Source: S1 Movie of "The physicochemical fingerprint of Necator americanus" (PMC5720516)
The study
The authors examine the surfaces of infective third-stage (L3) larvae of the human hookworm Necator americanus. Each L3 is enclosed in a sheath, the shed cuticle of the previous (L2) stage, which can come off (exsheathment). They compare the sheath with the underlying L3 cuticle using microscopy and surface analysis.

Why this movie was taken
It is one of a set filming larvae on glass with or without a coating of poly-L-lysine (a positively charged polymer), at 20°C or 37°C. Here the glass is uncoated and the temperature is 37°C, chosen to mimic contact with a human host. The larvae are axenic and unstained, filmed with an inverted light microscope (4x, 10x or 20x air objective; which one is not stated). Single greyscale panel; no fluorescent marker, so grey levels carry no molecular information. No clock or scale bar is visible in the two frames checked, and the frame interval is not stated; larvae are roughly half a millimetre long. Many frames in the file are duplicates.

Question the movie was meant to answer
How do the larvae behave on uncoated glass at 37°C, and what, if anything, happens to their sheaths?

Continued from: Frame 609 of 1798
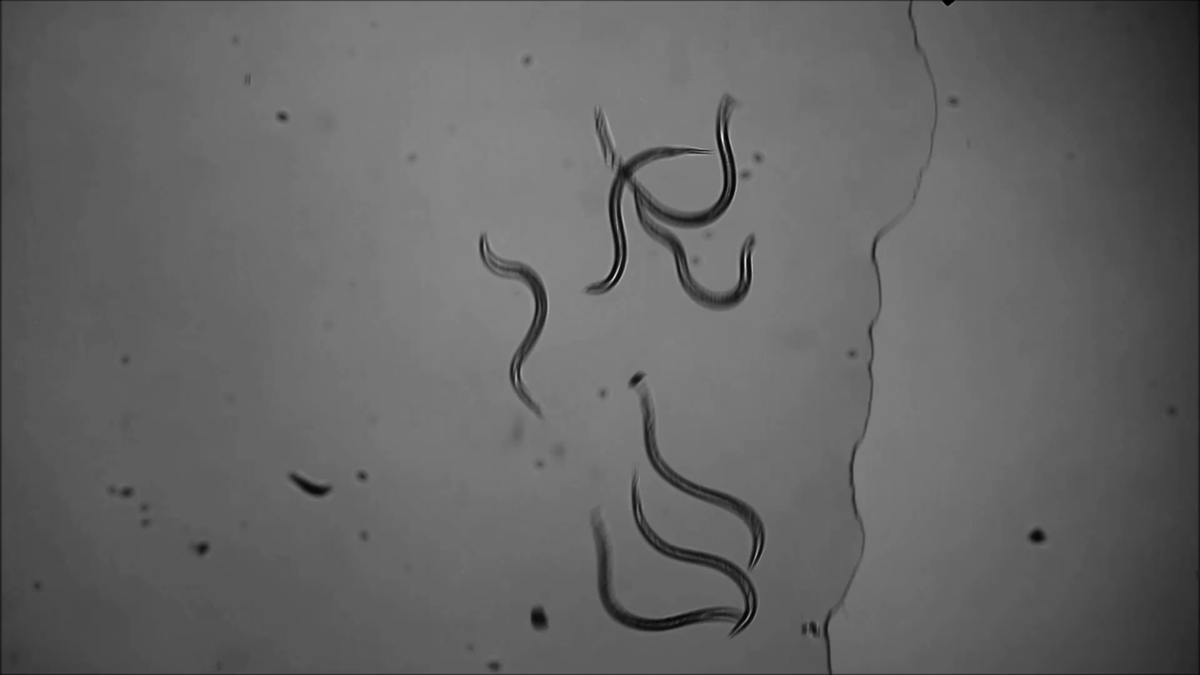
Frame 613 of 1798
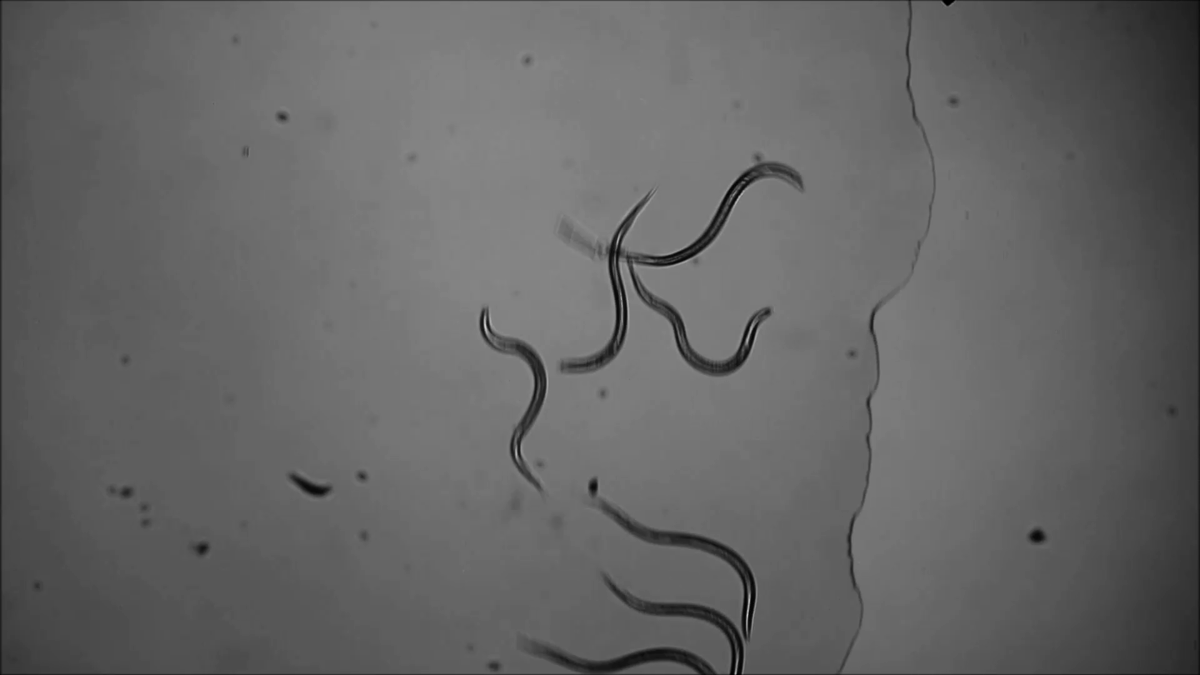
The active tethered larva opens its deep U into a long S, and the bend wave reaches its trapped tail. As that tail swings round, the pale tube swivels back into line with it, its crumpled base crossing the third larva's body. The tube looks broad and banded here, but that is blur from its fast swing, so the band pattern says nothing about its structure. What remains is a narrow, crumpled base and a blunt free end, which suits a collapsed cuticle sleeve. It comes no nearer to detaching.

The third larva swings its free tail through roughly 50° while still crossing the tube's base, so light snagging and simple overlap both remain possible. The partner keeps its U, and the larva beside them only travels with the sliding slide.

The lower larvae reshape into flatter arches as the slide movement carries two partly out of view. The particle follows the uppermost one's swinging end beyond the slide's shift. That suggests it is stuck or dragged by fluid rather than simply pushed, as I had written. No larva sheds a sheath.

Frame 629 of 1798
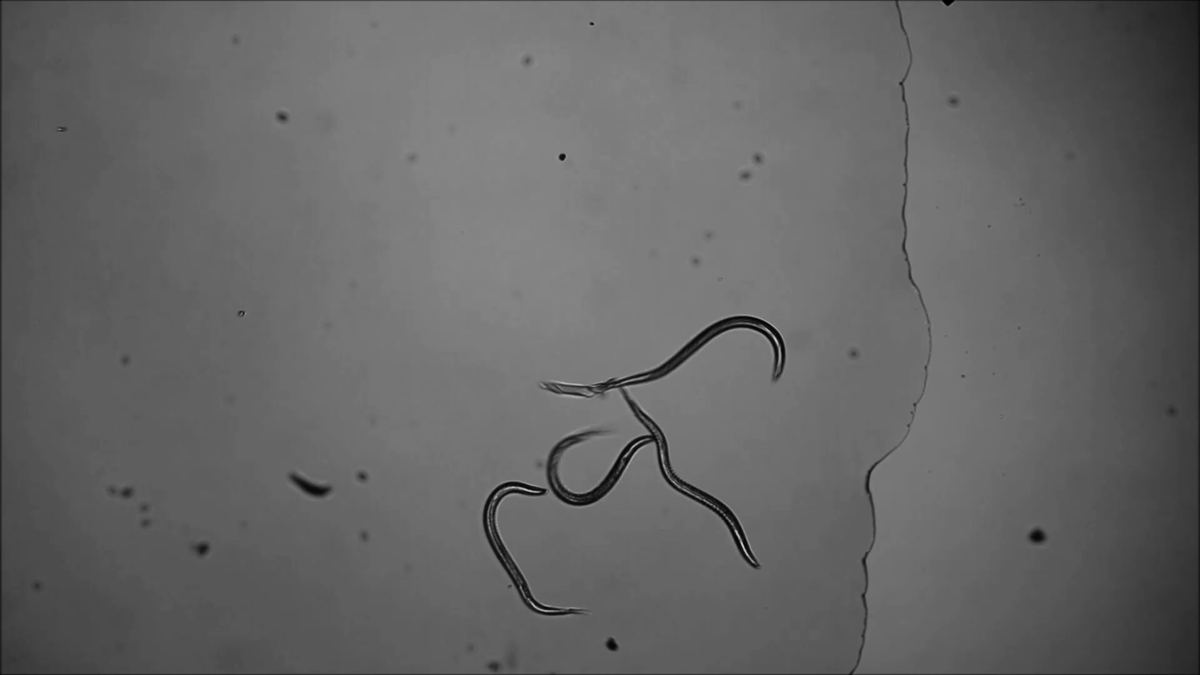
The third larva is now clear of the tube, so its sheath was not caught and its earlier crossing was probably overlap. Strong one-sided muscle contraction curls it into a closed ring, drawing its tail away from the junction. The ring then opens, and its other end comes to rest against the tethered partner's body.

With that larva gone, the partner's tail still meets the active neighbour's tail beside the crumpled base of the tube. The partner opens its U into an almost straight, shallow wave, and its rear bend flattens. The active larva reverses from arch to U and back, swinging the tube through a wide arc. The tube looks broad only while it swings fast, because of blur, and narrow when it slows; it neither lengthens nor detaches. Bending therefore frees a merely overlapping worm but not the tethered pair.

The larva beside them, nearly passive before, tightens its S into a C. The others leave view as the slide moves, and no new shedding is visible.

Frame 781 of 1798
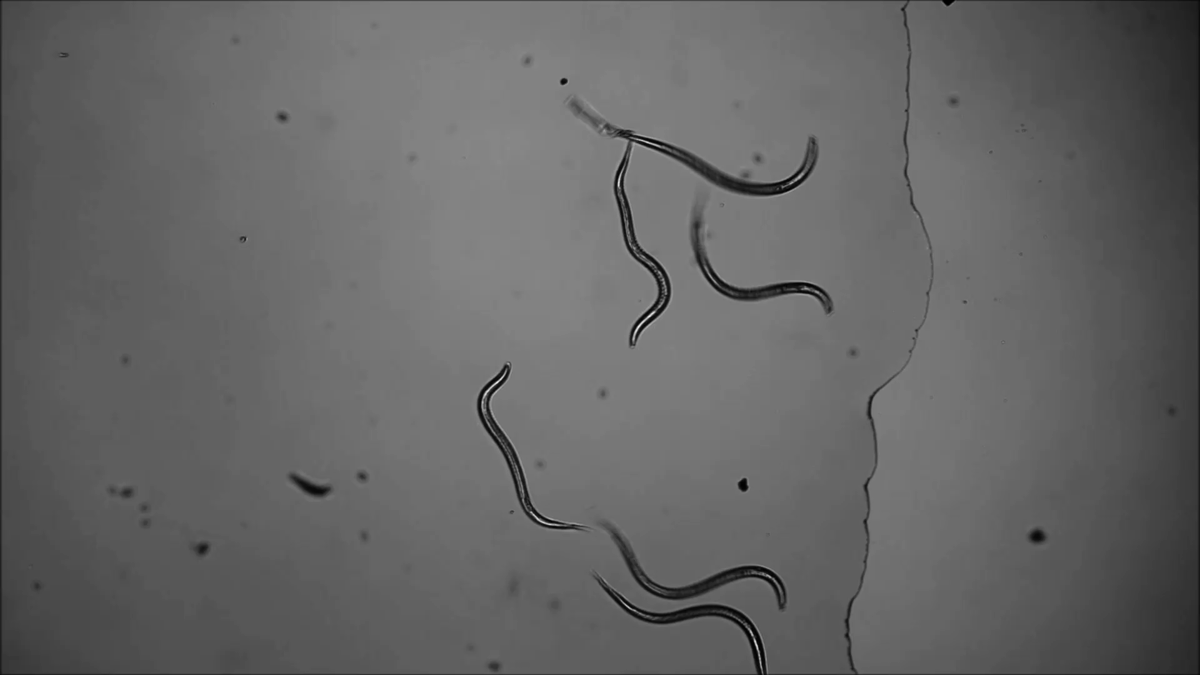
The third larva passes right across the tethered partner and comes away free, so even close looping does not bind two larvae without a sheath snag. Its bends overlap a tightly curled loop over the partner's body; its head then meets the active neighbour, and it parts from both.

The tethered pair moves well over half a body length relative to slide-fixed specks, much of it after the slide stops. The active larva travels sideways and its partner tail-first, which fits a tethered tail. The loose particle shifts partly the same way, so fluid flow, perhaps stirred by the worms, probably contributes alongside towing. The tube swivels and crumples at its base but neither lengthens nor detaches.

The solitary larva behaves differently: its front half swings between hooks and S shapes while its tail stays almost fixed to the slide. It may be lightly stuck there through its sheath, a possible exception to my remark that none sticks, although a less active rear would look similar. No sheath is shed.

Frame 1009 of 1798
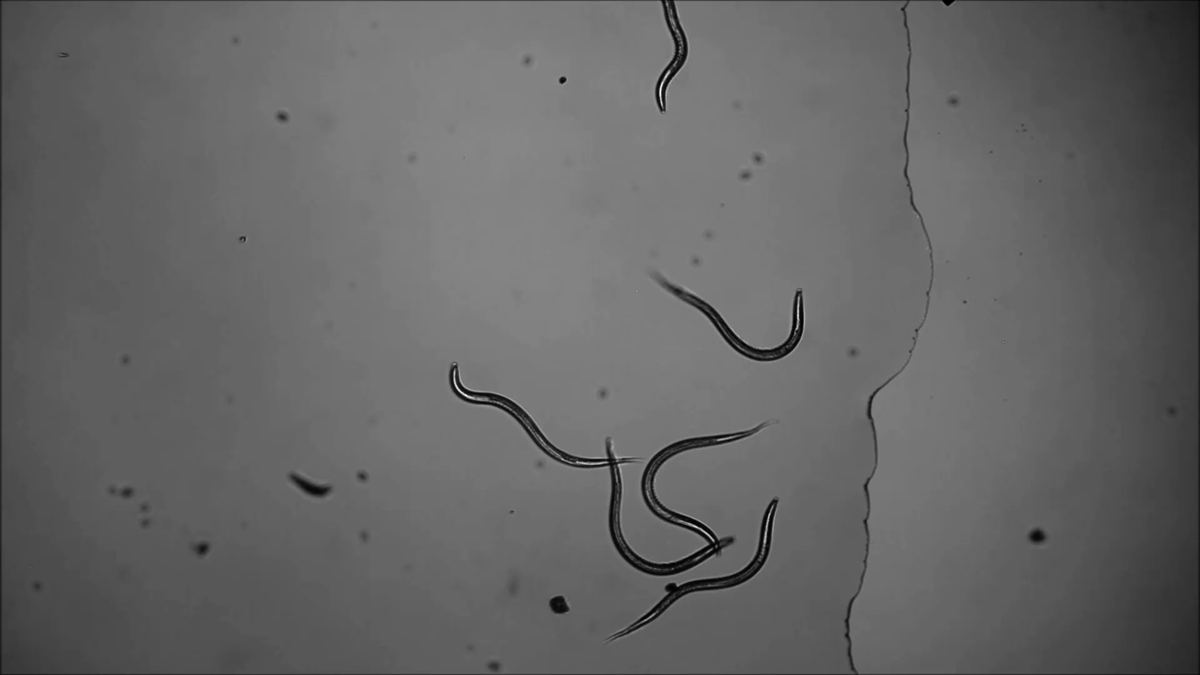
The untethered larvae keep bending and mixing without binding, while the tethered pair travels about a body length and mostly leaves view. Since the liquid edge stays put, this is real displacement. The partner goes tail-first and the pair roughly tube-first, so the active larva's head is not leading a tow. The third larva and, at first, the small particle shift the opposite way, so no uniform current explains it; thrashing and locally stirred fluid probably combine. The tube was still at the pair's tails when last visible.

The solitary larva's tail now shifts by about a third of a body length, so I withdraw my suggestion that it was firmly stuck; its rear simply bends less than its front.

The lower larvae move up beside it, repeatedly crossing and parting. One meets the large particle, which is displaced and then left behind. Clear, tapering tail tips on several larvae suggest intact sheaths, and no shedding is visible.

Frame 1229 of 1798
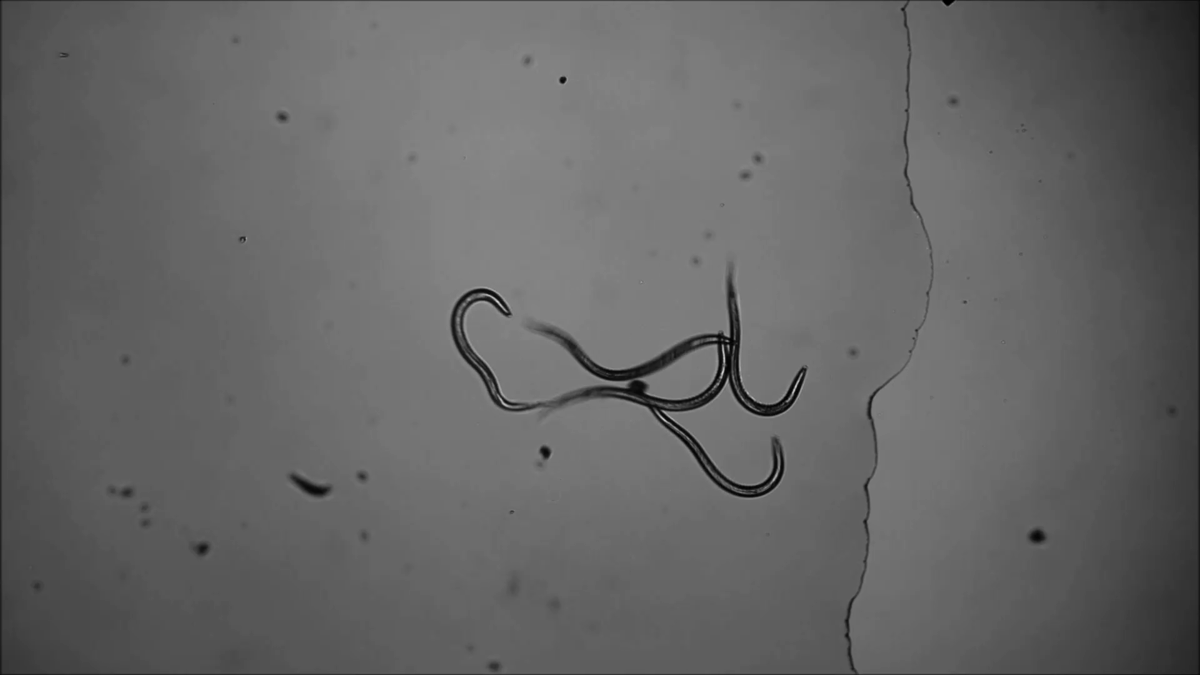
The larvae are still bending vigorously, and their contacts remain reversible. One curls around a neighbour and they part. Later the larva at the group's outer edge contracts strongly along one side, coils into a ring across its own tail, and then opens into an S. Neither another larva's surface nor its own holds it. Four bodies cross at the end, some softly focused, so they probably overlap at different depths rather than being bound.

Most of the group shifts toward the larva nearest the liquid edge, which barely changes position, so they crowd together. The large particle moves roughly a body length the same way, while the small one wanders back and forth. The two particles nearly meet and then separate, so neither seems stuck to a sheath. Fluid stirred by thrashing, plus direct knocks, explains this better than directed swimming.

The tethered pair is now out of view. Among the larvae still visible, clear tail tips persist where focus allows, and no sheath comes off.

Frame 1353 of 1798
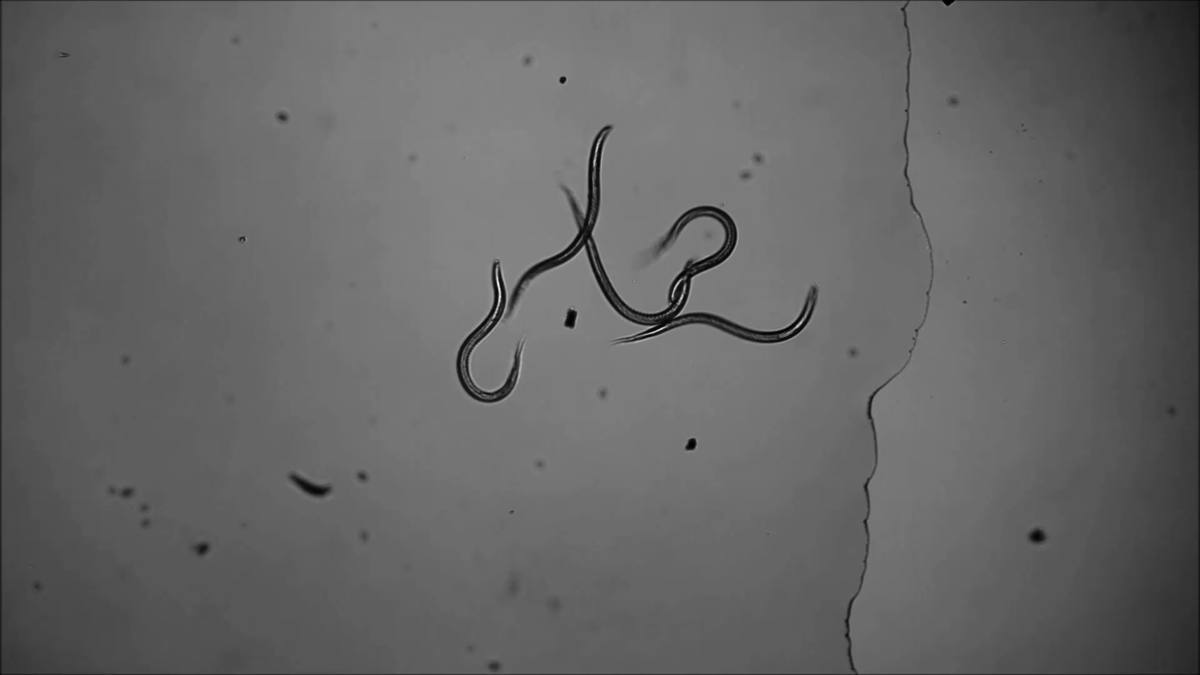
The five larvae in view keep bending actively, and the fluid around them is probably being stirred into an uneven, local flow. The small particle travels about half a body length toward the liquid edge without a larva visibly touching it, while the large one tumbles and drifts the opposite way. A single uniform current would not carry both like this. The large particle also comes clear of the larvae that covered it, so it is not stuck to a sheath.

Strong one-sided contraction curls one larva into a ring across its own tail, and later the outermost larva does the same; both reopen. Two others loop over each other and then loosen to a single crossing. At the end, two blunt front ends cross twice, leaving a small eyelet between them. Whether they are twisted together or merely overlapping cannot be judged yet.

Clear, tapered tail tips remain where focus allows, suggesting intact sheaths, and no larva visibly exsheaths.

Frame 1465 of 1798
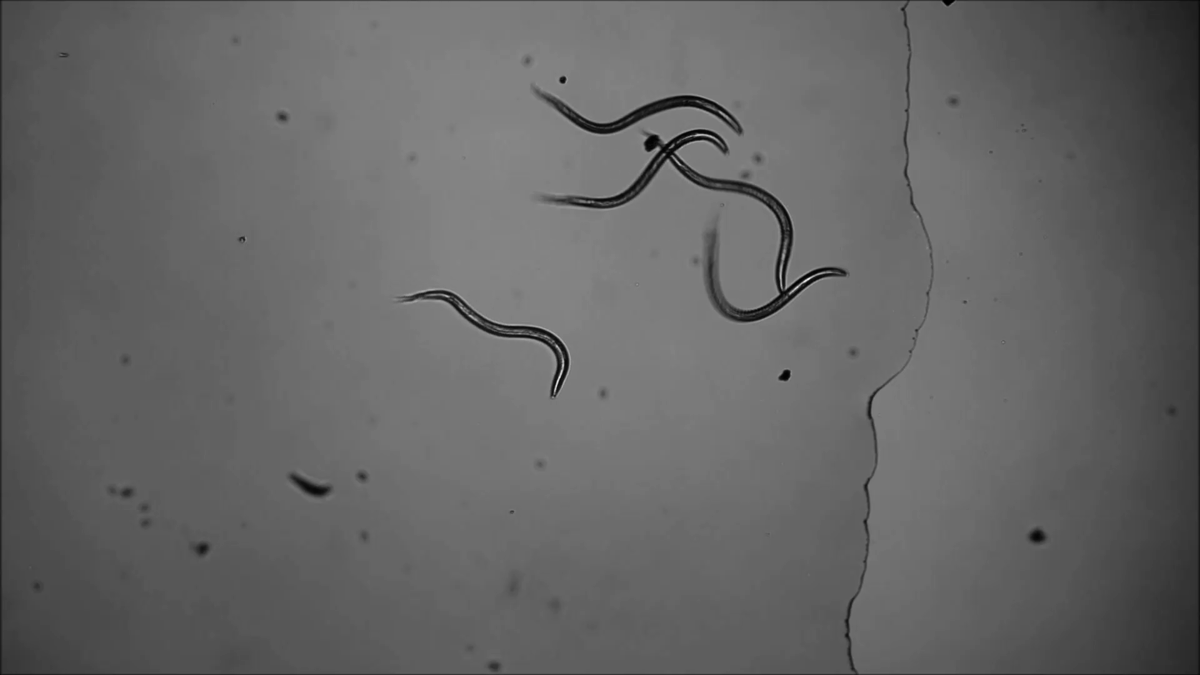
The paired front ends that formed an eyelet were only overlapping: ordinary alternating bends open it early, and those larvae loop, part and cross again in new combinations. Strong one-sided contraction coils the solitary larva into a ring across itself; it reopens and ends with its tapered tail pointing roughly the opposite way, having made almost no net progress.

Two larvae nearest the liquid edge touch in a rhythm. About every 18 frames their bends bring the two front ends together, and between touches the front ends swing well apart while the mid-bodies press back to back. The meetings therefore come from two bodies beating at nearly the same rate, each close to one cycle per 18 frames, rather than from heads sticking. Whether their near-synchrony is chance or comes through the fluid they share cannot be told.

The large particle travels over half a body length with the larvae, sometimes beside one tail and sometimes clear of every body, so knocks and stirred fluid probably carry it. The small particle drifts toward the liquid edge untouched. Clear tail tips persist, and no larva exsheaths.

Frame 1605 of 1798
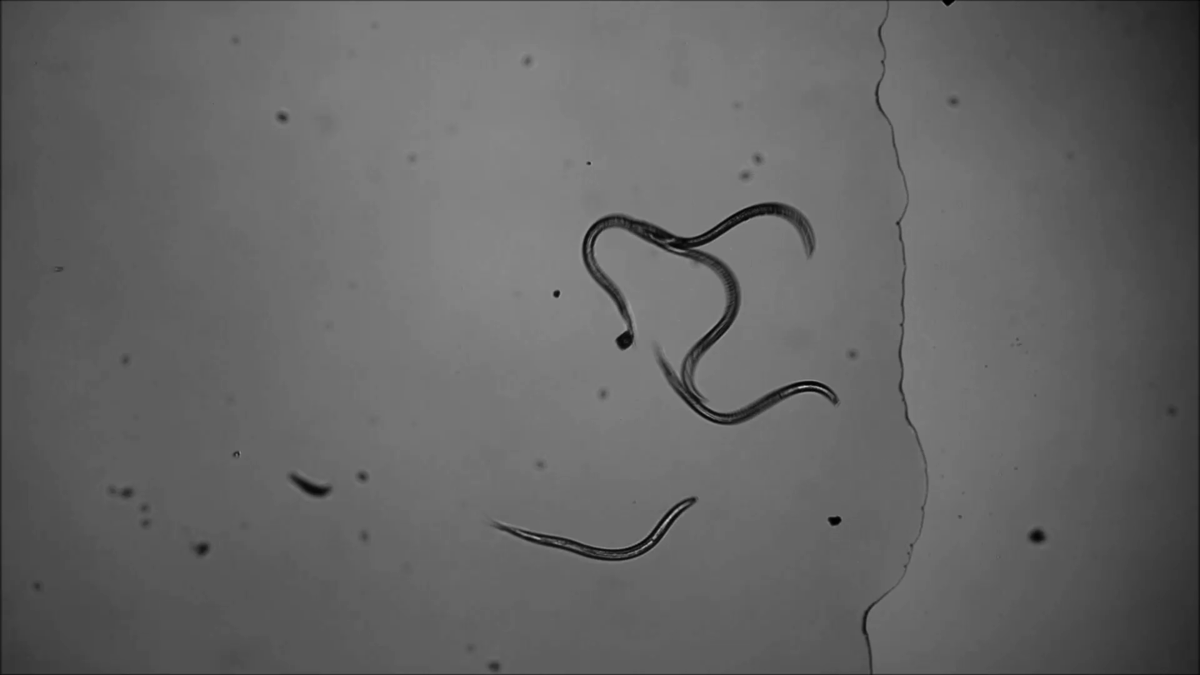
The recurring head contact near the liquid edge ends by ordinary bending: the neighbour arches and comes clear early in the interval, so nothing held the two heads together. The topmost larva then contracts strongly along one side into a ring across its own body, and reopens soon after.

Part of the group's exit and return is the slide moving, most of it late. Relative to slide-fixed marks, the larva nearest the liquid edge still shifts roughly a third of a body length away from the solitary one, which moves about 0.4 of a body length toward the liquid edge. The large particle barely moves overall, so uneven stirring and thrashing fit better than one current. Near the end one larva's tail tip rests on that particle and stays there while its body sweeps round, and the particle moves to and fro with it. That may be a light snag or sticking at the tail, though simple pushing is possible.

At the end, three larvae lie alongside one another over a short stretch; overlap or a snag cannot yet be told apart. Fine cross-ridges show on some bends, perhaps sheath striations or wrinkles. With clear tail tips persisting, sheaths probably remain on, and none visibly comes off.

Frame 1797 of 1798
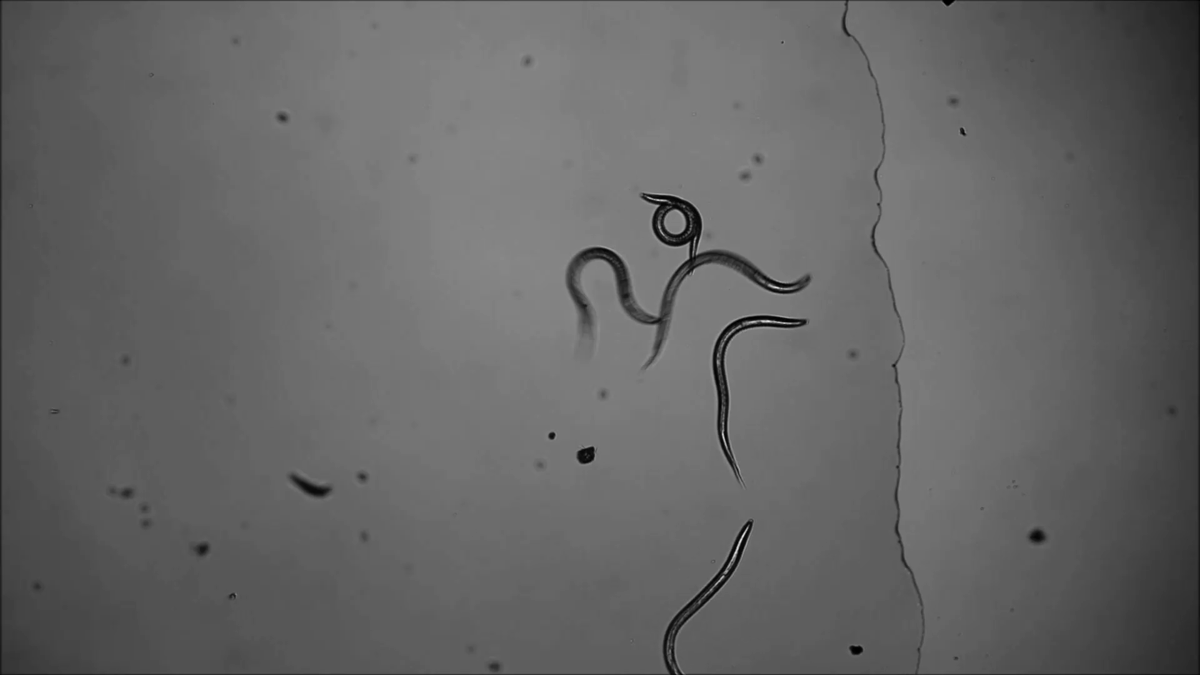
The larvae reach the end of the film still bending strongly and free of one another. The three bodies that lay alongside each other soon separate into independent worms, so that contact was only overlap. Strong one-sided contraction coils members of the group into closed rings several times, and they reopen. Later one larva's hooked end loops around another's tail region, and the hook has come free by the last frame. One larva ends coiled into a tight ring, its clear, narrow tail tip reaching a neighbour.

The tail that rested on the large particle lets it go early on; tails touch it again and leave it, so any hold is weak. Once an early slide movement ends, the group of four shifts about half a body length away from the large particle and a slide-fixed speck beside it, while the solitary larva moves much less. Blunt ends mostly point toward the liquid edge, yet the shift runs largely across their long axes, so it is probably a by-product of thrashing.

No larva visibly sheds its sheath or sticks firmly to the bare glass. Warmth and vigorous bending were therefore not enough here for visible exsheathment; the tethered pair's outcome remains unknown, and any effect of temperature or coating needs the companion movies.

